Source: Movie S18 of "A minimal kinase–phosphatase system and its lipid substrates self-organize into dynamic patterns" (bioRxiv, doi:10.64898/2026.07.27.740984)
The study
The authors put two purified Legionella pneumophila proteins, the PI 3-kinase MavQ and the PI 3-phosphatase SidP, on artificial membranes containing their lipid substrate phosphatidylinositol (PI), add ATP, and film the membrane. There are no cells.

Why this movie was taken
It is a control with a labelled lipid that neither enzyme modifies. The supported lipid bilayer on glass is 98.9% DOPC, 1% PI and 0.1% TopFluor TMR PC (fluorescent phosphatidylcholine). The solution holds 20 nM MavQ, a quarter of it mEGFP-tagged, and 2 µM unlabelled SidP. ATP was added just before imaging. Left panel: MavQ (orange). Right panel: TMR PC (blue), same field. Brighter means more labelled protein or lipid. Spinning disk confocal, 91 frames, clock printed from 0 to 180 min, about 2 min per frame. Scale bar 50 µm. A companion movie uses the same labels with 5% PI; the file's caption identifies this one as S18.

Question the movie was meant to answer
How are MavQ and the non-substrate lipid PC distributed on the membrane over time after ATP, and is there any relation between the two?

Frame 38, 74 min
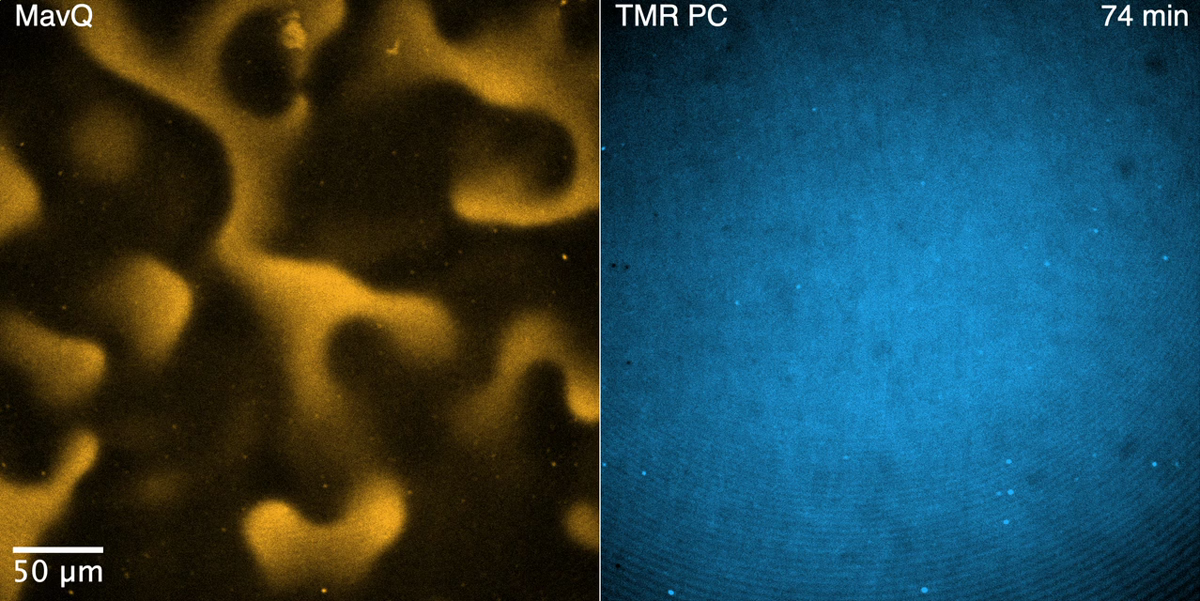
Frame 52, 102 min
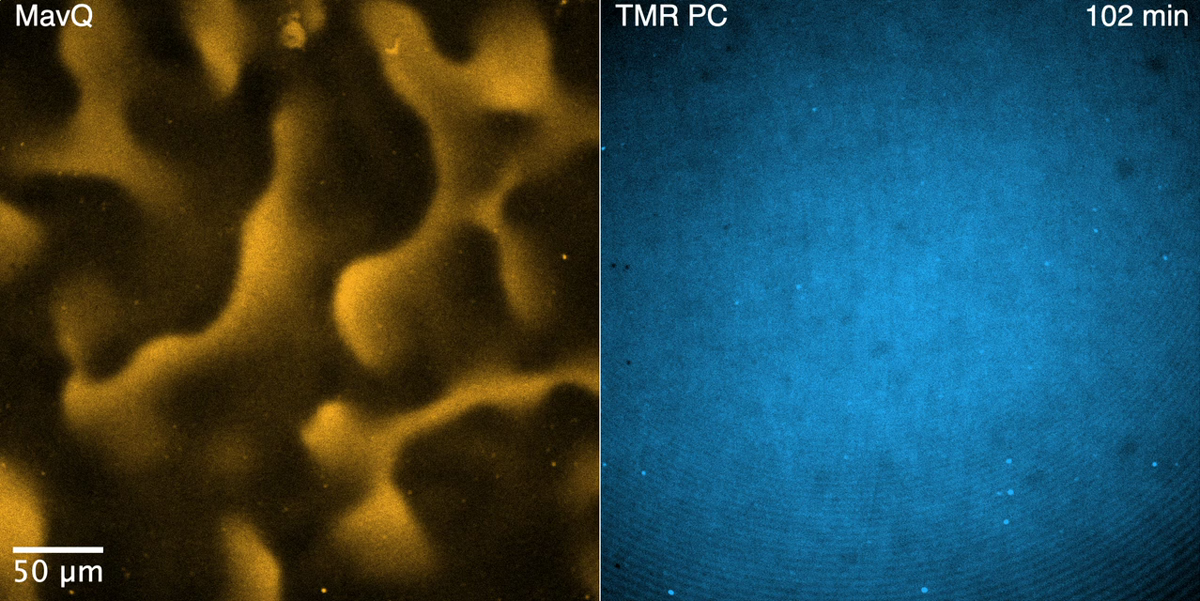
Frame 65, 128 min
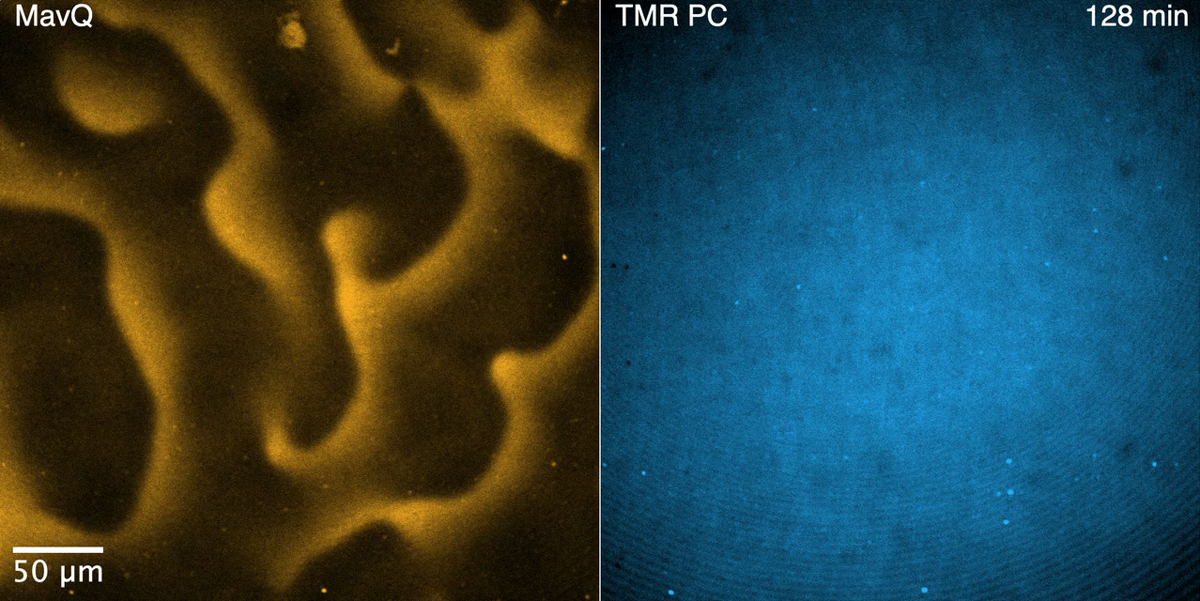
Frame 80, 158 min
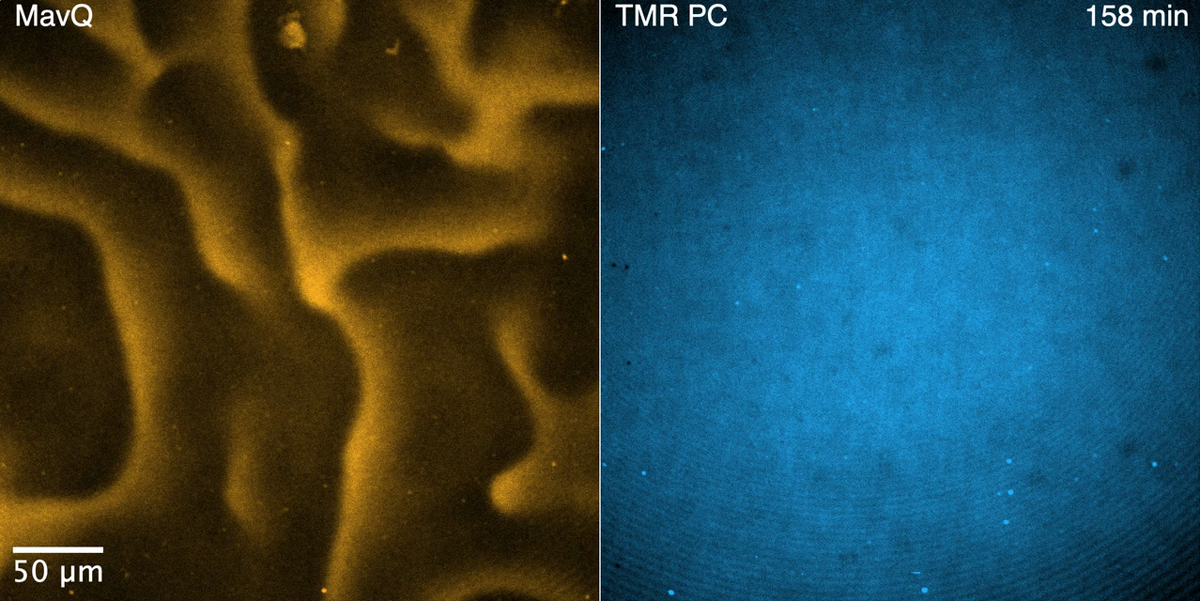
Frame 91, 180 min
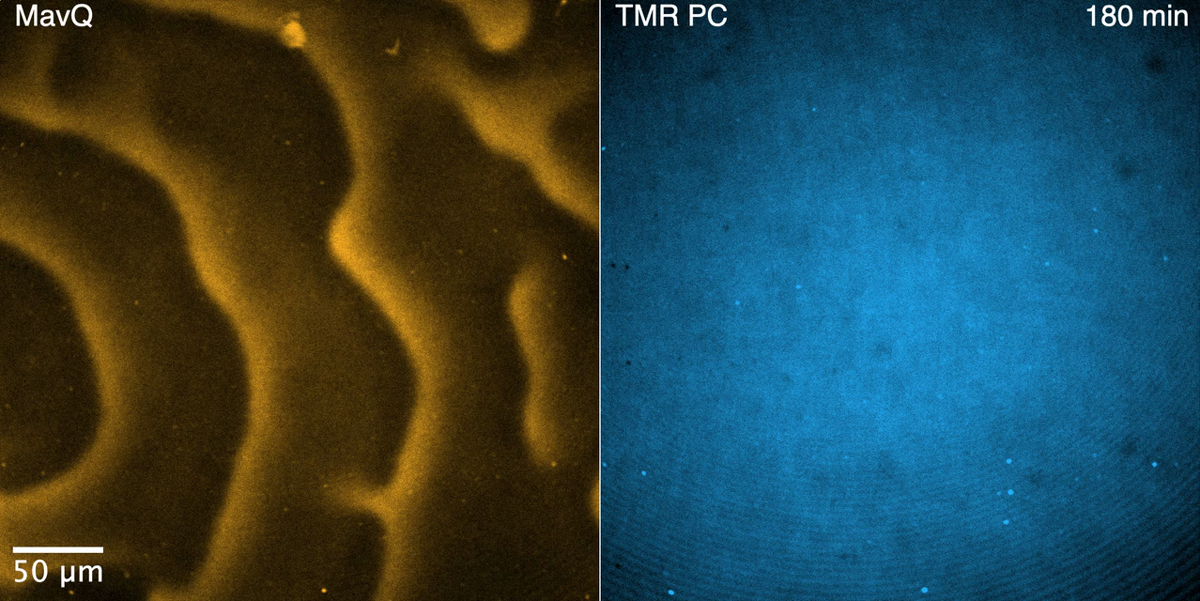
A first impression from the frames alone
MavQ stays loaded in one patch for over an hour while the membrane around it cycles. In the kymograph the middle of the line never empties from about frame 40 to frame 82, while dark clearing wedges enter repeatedly from both ends, stop at limited depth and refill. The hub is intermediate in brightness, dimmer than the travelling crests. Clean clearing then sweeps the whole line. MavQ elsewhere is cleared within minutes, so a fixed SidP takeover time does not explain this. The hub may be a stationary non-oscillating state coexisting with waves, a phase-singularity region, or a place where surrounding waves keep resupplying PI or MavQ. The mechanism is inference; the persistence is seen.

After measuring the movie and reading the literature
Protein patch stays filled while waves circle it
On an artificial membrane where a Legionella lipid kinase sweeps past in waves about every 13 minutes, one spot some 35 micrometres wide stayed covered by the enzyme for about 86 minutes while mostly two or three wave arms circled it like a pinwheel, and it emptied around the time the pinwheel broke up; this was followed once, so the cause is untested.

What keeps this patch loaded is untested, and it was followed once: one whole hub in one movie. What is seen is this.

MavQ makes PI3P and binds it, SidP removes it, and at 1% PI bands of MavQ pass any point of the membrane about every 13 min. The first reader noticed that one place at upper right never emptied. That is correct. The hub centre is loaded in 44 of 44 frames from 41 to 84, varying by 7% against a typical 50% elsewhere. At thresholds of 86 and above nothing else comes close except a second patch cut by the left edge. Empty gaps elsewhere last one frame in only 1,380 of 18,754 cases, so a missed emptying is unlikely.

The dark wedges in the kymograph are gaps between wave arms that turn counter-clockwise around the hub. Phase winding at 36 µm radius is at least +2 in 39 of 40 frames, while places away from the hub average at most 1.25. From frame 62 to 80 three arms make nearly a full turn in 36 min. Order is lost at frames 80-84 and the core empties at frame 85. So two of the reader's suggestions, a stationary loaded state and a phase-singularity region, appear to describe one place. Resupply cannot be tested here.

Several measurements cut against a simple pinwheel. Nearer the centre the winding is lower (at least +2 in 32 of 40 frames at 28 µm, 18 of 40 at 19 µm), so for much of the time this is a cluster of singularities. The core was sometimes loaded at low winding. Net turns of the three-fold mode are within the null; its amplitude and coherence are not. Away from the hub, winding does not predict loading.

Loaded patches occur in 4 of 5 other movies (S7, S14, S17, S19, not S16). Two in S17 and one in S19 barely rotate, so rotation is not needed for a loaded patch. In S7 one three-lobed spot turns once in about 42 min with a loaded centre, near the S18 value of about 38 min.

The paper reports quasi-stationary spots, shows that S7 spot with rotation arrows (Fig. S4C) and models loaded domains among moving bands (Fig. S7). It uses S18 only for PC exclusion (Fig. 3G). Coexisting stationary and travelling patterns are known for MinDE. What remains new is the loaded core with several arms inside a wave field, and its loss as they break up. Whether circulation protects the core or the core anchors the arms is open.

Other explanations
(a) A stationary loaded domain on which waves merely anchor (0.5 as the cause; compatible with the description above). For: loaded patches in S14, S17 and S19 persist; two continuously loaded S17 patches and one S19 patch show little angular drift (+7, +1, +5 degrees per frame), so rotation is not needed; the authors' model shows loaded domains among moving bands (Fig. S7A,C). Against: the S18 hub is strongly circulated, does not grow and dissolves, whereas S17 and S19 fill in. (b) A wave sink collecting PI, PI3P or MavQ (0.3, may act together with a). For: inward propagation in frames 43-83 (-0.256, lower than 98.75% of grid rings) and 43-62 (-0.434). Against: in frames 63-83 it is weak (-0.073, 25th percentile) while the hub persists. S18 has no PI label, so resupply is untested. (c) A membrane defect or aggregate (0.07): the patch oscillated before frame 41 and after 85. Its relative TMR PC fell 4% (null about ±0.8%) but did not recover on emptying (+0.6%); the null disks were not in the corner, so bleaching or illumination is not excluded and no conclusion is drawn. (d) Undersampling or successive unrelated waves (0.03): argued against by gap lengths and the unbroken core. (e) A one-armed spiral core (0.08): places with |winding| 1 average 68-74 and are loaded 25-30% of the time, against 121 and 82% for +3, but the +3 samples come largely from this hub, and the innermost ring often reads +1.

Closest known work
Nearest, opened: PMC13483921 (the source preprint, read by DOI), which reports quasi-stationary spots and an isolated rotating three-lobed spot with the same enzymes (Fig. S4C). Left as new: one loaded core inside an active wave field with two to three arms around it, and its loss as they break up. PMC8155659 (opened): wild-type MinD/MinE on flat bilayers shows travelling and stationary patterns that 'could also coexist or switch'; same class of coexistence, different chemistry, and no multi-armed rotation in the passages I read. PMC3732196 (abstract only): multi-armed spirals in a simulated neuron network; same geometry, no protein core. PMC8494009 (abstract only): phase-defect framework for cardiac rotors; concept only. Seven searches found no report of the S18 behaviour; they cover only the openly licensed literature by title and abstract.

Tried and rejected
Saturation and duplicate frames: no problem. Threshold dependence: robust at 86 and above, not discriminating at 60. Wave sink as sole cause: inward flow fades while the hub persists. TMR PC as a marker of the hub: change does not follow emptying. A general rule that winding predicts loaded places: none away from the hub (r=0.01). Rotation as a property of every loaded patch: two S17 patches and one S19 patch show little drift; a third S17 patch drifts -16 degrees per frame but weakly (correlation 0.50 against 0.41 at zero shift) and its core falls to 68. The S7 spot at 0.5% PI: lobes visible late, rotation not resolved. Turn count of the three-fold mode: not outside the null. Left-edge hub: circulates in the opposite sense (+20 against -18 degrees per frame) but is cut by the edge, so winding cannot be measured, and its half ring crosses the burnt-in scale bar.

